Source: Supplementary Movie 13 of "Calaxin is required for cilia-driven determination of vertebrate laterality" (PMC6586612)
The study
Calaxin is a calcium-binding protein associated with the outer dynein arms of cilia and flagella. The authors made mice and zebrafish lacking Efcab1 and examined sperm flagella, tracheal and brain ependymal cilia, the cilia of the mouse embryonic node, and those of the zebrafish Kupffer's vesicle, along with left-right body asymmetry.

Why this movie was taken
It introduces the nodal monocilia and how they move, before comparison with the mutant. It appears to be a wild-type embryo at about E7.5, but neither the caption nor the frames state the genotype. The node was cut out, placed cilia side up in culture medium and viewed from the ventral side by differential interference contrast with a 40x or 60x objective. There is no fluorescent marker; the grey, background-reduced look probably reflects image processing. Single panel. Yellow letters mark anterior (A), posterior (P), right (R) and left (L). A white scale bar is drawn, but its length is not given. Frame rate and elapsed time are not stated for this movie, and no clock is printed.

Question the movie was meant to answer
How do individual cilia on the node move, and what shape do they take while moving?

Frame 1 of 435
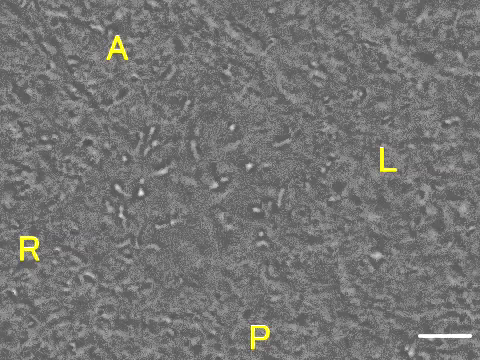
The mouse node is a shallow pit on the ventral midline whose cells each carry one short cilium. In other work, these cilia have mostly 9+0 axonemes, nine doublets without a central pair, and dynein arms slide the doublets to drive rotation, typically clockwise in ventral view at around 10 turns per second. Planar polarity places the basal bodies toward the posterior side of each cell, so the cilia tilt backward. They sweep leftward far from the surface and return rightward close to it, where drag from the cell surface weakens the return, giving net leftward flow. Crown cells at the rim sense that flow and bias Nodal signalling to the left. Calaxin associates with outer dynein arms, so this apparently wild-type node sets the reference for how cilia move and bend before the mutant comparison.

Here many separate monocilia project from the central pit cells. Some appear as short rods, straight or slightly curved, and so lie partly in the focal plane; the compact bright spots are probably cilia seen nearly end-on, or just their tips. Their differing orientations fit neighbours caught at different phases of rotation, but a single frame cannot show beating, direction, or which end is the base.

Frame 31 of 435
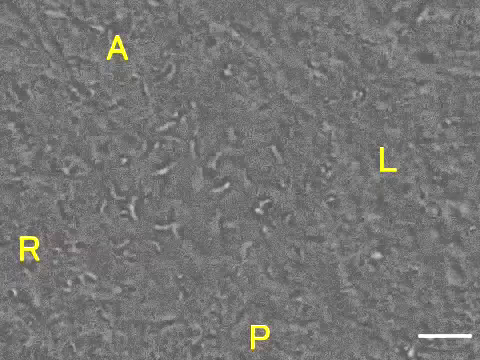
Many pit-cell cilia are rotating, each around its own site while the cells stay in place. On the right side of the pit, one cilium just posterior to a still rod carries its free end through left, posterior, right and anterior in about 28 frames: a full clockwise turn in this ventral view. Neighbouring cilia also keep changing orientation and apparent length, shifting between short rods, arcs and compact spots. This fits rotation that carries each shaft into and out of the focal plane, probably driven by dynein sliding the doublets against a fixed basal body. Several shafts form a single smooth arc rather than a travelling wave, so they bend as they move, plausibly through dynein force working against fluid drag.

Not every cilium moves equally. A few rods in the central pit keep nearly the same position and angle while neighbours sweep past, so they may be immotile, as some nodal cilia are in other work. The earlier end-on reading cannot cover every bright spot: one toward the left-posterior edge never changes.

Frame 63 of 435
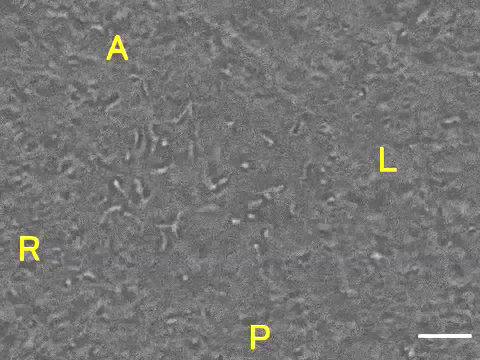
The motile cilia keep cycling about fixed sites, so the node continues in a steady beating state. On the right side of the pit, clustered cilia pass through spots, rods and arcs without leaving their positions, as expected if anchored basal bodies hold each shaft while dynein bends and turns it. The cilium timed earlier makes another clockwise turn in about 28 frames.

Two rods stay put. One in the central pit holds almost the same place and angle, which strengthens the case that some cilia are immotile. The other, to its right-anterior, rocks slightly anteriorly and back without turning around, so it is not wholly still.

A third rod, slightly posterior, is more informative. Its right-hand part hardly moves, while at its leftward end a second shaft points posteriorly, shrinks to a spot, lengthens anteriorly, swings left and returns posterior, where it crosses the rod as a fork. A cilium cannot branch, so this is a beating neighbour overlapping a still shaft. It makes nearly a full clockwise turn in these 32 frames, somewhat slower than the timed cilium.

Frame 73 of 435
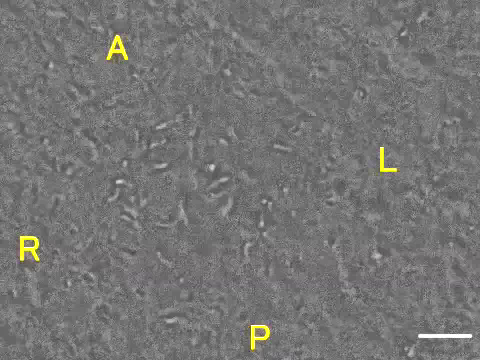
The motile cilia keep rotating clockwise in this ventral view. Just posterior to the forked pair, the timed cilium pivots around its right-hand end, presumably the basal body. Its free end swings from anterior through left to posterior, somewhat more than a third of a turn in 10 frames, consistent with its 28-frame rhythm. A cilium in the anterior centre turns the same way, and so does one beside the still central rod. A shared direction among separately anchored cilia suggests it is built into the axoneme's handed ring of doublets and dyneins. Clockwise turning carries each free end leftward while it points anteriorly, as leftward flow requires, but posterior tilt is not resolved here.

The shaft stays bent in one direction as it turns, with the tip trailing the base and no travelling wave. That is what drag should do to a flexible shaft turned from its proximal part. At the fork, the moving arm shrinks to a bright spot and re-emerges while the adjoining rod stays, supporting two overlapping cilia, one beating and one still.

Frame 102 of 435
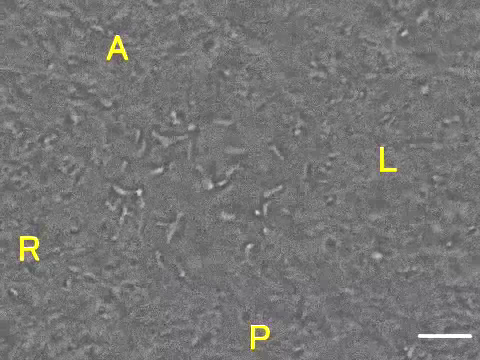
The timed cilium, posterior to the forked pair, completes another full clockwise turn. Its free end sweeps from posterior through right, anterior and left, and back to posterior in about 28 frames, with no clear pause, so its period is stable. Without a frame rate, this cannot give a frequency. Near-steady circling fits dynein activity passing around the ring of doublets, rather than the separate power and recovery strokes known from 9+2 multiciliated cells.

The forked pair's moving arm also goes clockwise, from anterior through left to posterior, but needs some 20 frames for about half a turn, so it is slower. The adjoining rod stays still. Farther left, a hooked shaft disappears and then reappears posterior to a bright spot; this could reflect a posteriorly tilted cone, but overlapping neighbours leave that unproven.

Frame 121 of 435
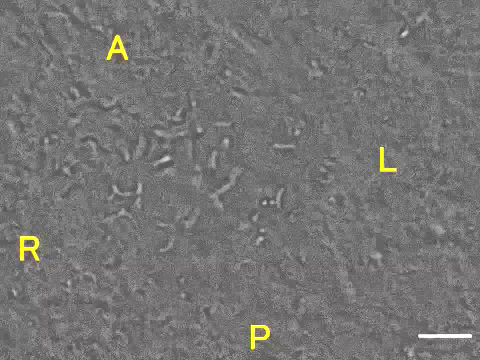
The node stays in steady rotation. The timed cilium's free end passes from posterior through right and anterior almost to left around a fixed base, about two-thirds of a turn in 19 frames, which again predicts about 28 frames per turn. Dynein activity therefore seems to circulate around the doublets at a fairly constant rate. The shaft is not merely a gentle arc: as it turns from right toward anterior it hooks through roughly a right angle, with the tip trailing the base, then straightens as it points anteriorly. The proximal part seems to lead while the distal part is dragged behind.

Farther left, the hooked cilium points posteriorly, swings toward the right, then collapses into compact spots. This repeated loss of visible length modestly strengthens the posterior-tilt idea: a tilted shaft would lie flatter when posterior and stand nearer upright when anterior. Crowding still prevents proof.

The rod right-anterior of the central one shifts anteriorly again, as it has about once every 30 to 40 frames so far, without turning around. Such regular rocking makes it unlikely to be immotile; its own dyneins or its neighbours' flow could drive it.

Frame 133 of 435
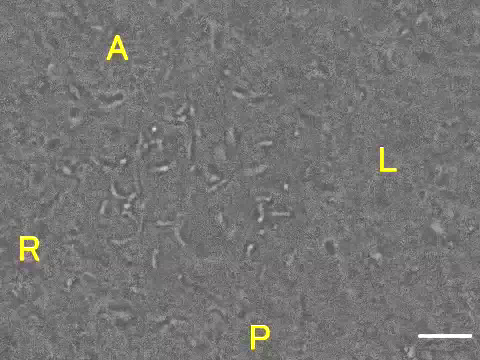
The timed pit cilium closes its turn. Its free end passes from anterior-left through left to posterior in roughly 10 frames, around a base that stays put. With the preceding stretch, one turn takes about 28 frames, and the leftward sweep is not clearly faster or slower than the rest. Dynein activity therefore probably moves around the doublet ring at a nearly even pace. The shaft goes from a strongly bent arc, tip trailing, to an almost straight rod without a travelling wave, so its curvature changes within the turn.

The forked pair's moving arm, just anterior and to its left, sweeps the same way almost in step. Because this arm has been turning more slowly, the two are probably passing through the same phase by chance rather than being locked together by the fluid.

The bright rod in the right-central pit swings back posteriorly after its anterior excursion, again without turning around. This completes another cycle of its regular rocking.

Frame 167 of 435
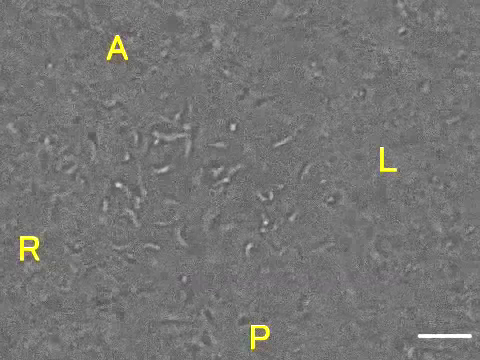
The pit cilia hold a regular clockwise rhythm, but each at its own period. The timed cilium posterior to the forked pair points posteriorly, right, anteriorly, left and posteriorly again in about 28 frames. The fork's moving arm also completes a full turn, in about 34. The two therefore drift out of phase, arguing against tight fluid coupling of this pair.

In the timed cilium, the sweep from right through anterior to left takes about 13 frames and the posterior return about 15, so its pace is nearly even. A strongly tilted cone should look uneven in projection even with steady dynein cycling, so this timing gives little support for posterior tilt.

The fork's arm fits that tilt less well still: it shrinks to a spot between posterior and anterior, yet looks long when anterior. Its cone may lean differently, or the adjoining rod may hide part of it. That rod still does not circle.

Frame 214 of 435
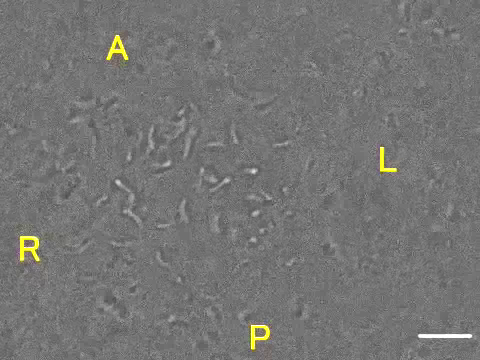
The node's rotation is steady: two well-followed pit cilia each pass through well over one further clockwise turn without a pause. The timed cilium sweeps from right through anterior and left to posterior, then around again to posterior, giving about 29 frames per turn. The forked pair's moving arm goes posterior, anterior, left, posterior and anterior again in about 34 per turn, as before. Each cilium thus keeps its own rate, probably set by its length, local drag or dynein activity, and the two keep slipping relative to each other.

The arm again shrinks to a compact spot between posterior and anterior, so this is a reproducible part of its cycle, probably the shaft rising toward the viewer on its right side. The timed cilium's anterior sweep is close in duration to its posterior return, so its timing again does not reveal a tilt. The rod beside the arm and the central rod still do not circle, so absence of rotation persists over many neighbouring beats.

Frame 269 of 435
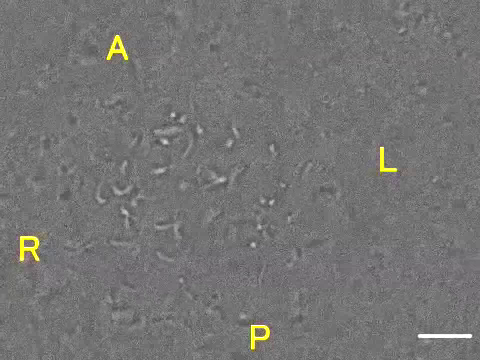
The node keeps up steady clockwise rotation, but its cilia do not share one clock. The timed cilium passes right, anterior and left repeatedly, each position returning after about 28 frames. The forked pair's arm goes anterior, left, posterior, shrinks to a spot, then points anterior again, with individual turns of about 30 to 37 frames that average close to its usual 34.

Over this interval the timed cilium makes about two turns and the arm about one and two-thirds, so they slip by roughly a third of a cycle. That argues against these neighbours being phase-locked by the fluid. Their rates probably reflect differences in length, local drag or dynein activity.

The timed cilium takes about 13 frames from left through posterior to right and about 14 for the anterior half, so its timing does not support posterior tilt. The rod beside the arm and the central rod still do not circle. The bright right-central rod instead keeps rocking, with anterior swings about 32 frames apart.

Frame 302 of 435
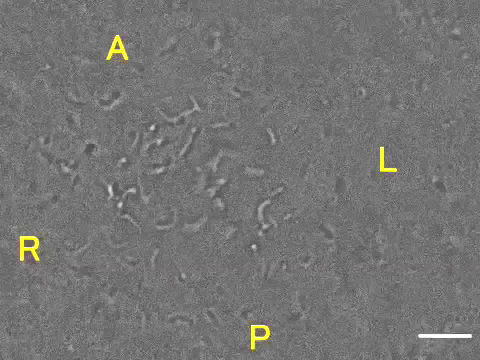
The forked pair's arm is slowing, while the timed cilium keeps its pace. The timed cilium passes from posterior-left through posterior, right, anterior and left, and regains its starting angle after about 28 frames. The arm goes from posterior through its compact spot to anterior in about 11 frames, much as before, but then needs about 20 to sweep from anterior to left, a stretch that took 8 to 14 in its earlier turns. Because a close neighbour does not slow, the cause is probably local to this cilium: weaker dynein drive, or an obstruction by the surface or the adjoining rod. A cone leaning leftward could explain its compact spot on the right side, but not this new delay.

A gap now separates the arm from the adjoining rod, strengthening the two-cilia reading. The rod still does not circle, but its leftward end curves anteriorly, perhaps bent passively by its beating neighbour or by weak dynein activity.

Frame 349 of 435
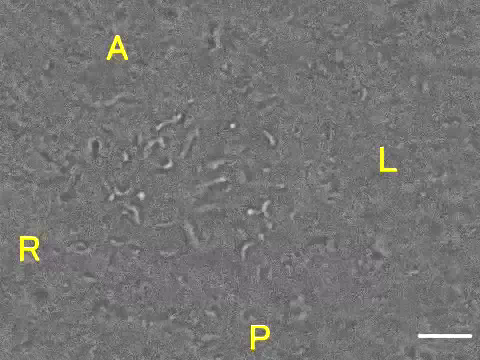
The forked pair's arm stops rotating. It hangs near its leftward position, takes about 35 frames to creep through the next quarter turn to posterior, then drifts slightly back toward posterior-left instead of going on to its compact spot and anterior. The shaft can be followed throughout from the same base, so this is a motile cilium that has stalled. Its neighbour does not stall: the timed cilium makes about one and two-thirds further clockwise turns at roughly 28 frames each and a nearly even pace. A general loss of energy or temperature in the dissected node is therefore unlikely; local dynein failure, damage or a mechanical snag could each explain it.

The central rod still does not circle. The rod beside the arm slowly loses much of its anterior curve, although the arm is no longer beating against it. The bright right-central rod keeps rocking, with another anterior swing partway and its leftward end hooking at the close. Continuing after the arm has stopped, this rhythm cannot be driven by the arm.

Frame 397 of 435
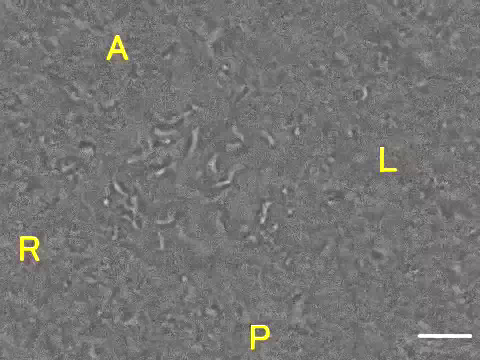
The pit's dynein-driven rotation stays regular in the timed cilium. From left, it passes posterior, right and anterior, then goes around again to anterior: about one and three-quarter clockwise turns, or 27 to 28 frames each, with no clear pause.

The forked pair's arm remains stalled. It lies between posterior and left while the timed cilium goes around, and its outer part swings gradually leftward and fades, probably by bending out of the focal plane. It never passes anterior. A cilium that had turned regularly now only drifts, so its drive is lost or blocked rather than merely slowed.

The bright right-central rod goes from hooked to compact to straight, and repeats this after about 30 frames, as it has throughout, without turning around. The nearest well-resolved rotators turn about once per 15 and 23 frames, so their flow would not obviously impose this rhythm. The rod is therefore probably beating weakly through its own dyneins. The rod beside the arm regains its anterior curve while the arm is stalled, so its flexing is reversible and does not need the arm's beat.

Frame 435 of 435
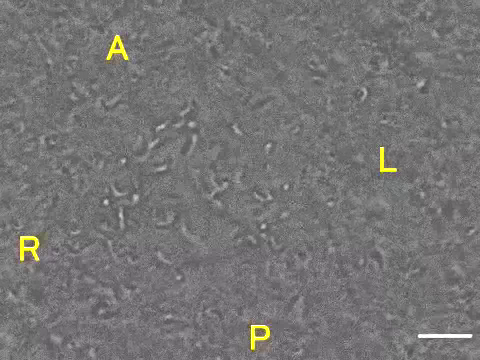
The pit's dynein-driven rotation runs unchanged to the end in most motile cilia. The timed cilium goes from anterior through left, posterior and right back to anterior in roughly 28 frames, then on to posterior-left: about one and a third clockwise turns. Its shaft swings about a fixed base and stays bent with the tip trailing, as expected if dynein activity circulates steadily around the doublets and drag bends the distal part.

The forked pair's arm remains stalled. It points posterior-left for the whole interval, longer than a turn of its neighbour, and does not restart.

The bright right-central rod swings anteriorly and hooks, about 32 frames after its previous swing, then straightens. Its rhythm has thus persisted through the movie, which favours weak beating of its own over irregular buffeting. The central rod does not circle, but it fades and lies steeper than before. This apparently wild-type node thus combines steady clockwise rotators, one cilium that stopped, one that rocks, and rods that never rotate; posterior tilt remains unproven.

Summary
Each pit cell of the mouse node carries one cilium. In other work, dyneins slide the doublets of these mostly 9+0 axonemes to drive rotation, and posterior tilt turns that rotation into leftward flow, which biases Nodal signalling to the left [PMC11727252]. In this apparently wild-type node, cilia rotate about fixed sites from the first frames. At least two dozen sites turn clockwise in ventral view, and none convincingly turns the other way. Each keeps its own period, from about 15 to 36 frames; no frame rate is given, so beat frequency is unknown. The best-followed cilium turns once per 28 frames to the end, without a clear pause. The forked pair's arm turns about once per 34 frames, slows from about frame 280, stalls between left and posterior by about frame 325, and does not restart. The right-central rod rocks about every 33 frames, while other rods do not rotate. Fluid flow, Nodal signalling and posterior tilt were not shown.

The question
The movie largely answers how the cilia move. Motile cilia rotate clockwise about fixed bases, each as a single bend with no travelling wave seen. In the timed cilium the bend is substantial, typically about 60 degrees and at times a right angle, and the tip trails the base (frames 102–133). This suggests that the proximal shaft leads and drag holds back the distal part. Frames 1–31 already contain a full turn, and frames 302–349 and 397–435 show its steady repetition. Shafts shorten to spots as they turn, probably by pointing toward the viewer, so this single focal plane cannot give full three-dimensional shape or tilt. Some cilia do not rotate.

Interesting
First, one rotating cilium stops while its neighbours continue (frames 280–435). It is followed continuously from one base, so I am confident of the stall, but not of its cause. Local dynein failure, light damage, a snag on the adjoining rod, or a calcium change acting on outer-arm dynein are all guesses. Calcium imaging during stalls, followed by staining of the same cilium for outer-arm dynein and calaxin, would help.

Second, non-rotating cilia sit among rotators. The central rod is the clearest, though it lies steeper near the end. The right-central rod instead rocks regularly, even after the arm has stalled and at a period unlike its nearest resolved rotators. I favour weak beating of its own, with moderate confidence. Raising viscosity, or laser-ablating a neighbour, could separate this from bending by flow.

Third, neighbours turn at different rates and drift through each other's phase, so close fluid locking is unlikely for the pair followed. The timed cilium also turns almost evenly, and its timing gives no consistent sign of posterior tilt. The tilt may be small or hidden in projection; my confidence is low. High-speed three-dimensional imaging with labelled basal bodies would measure tilt and angular speed.

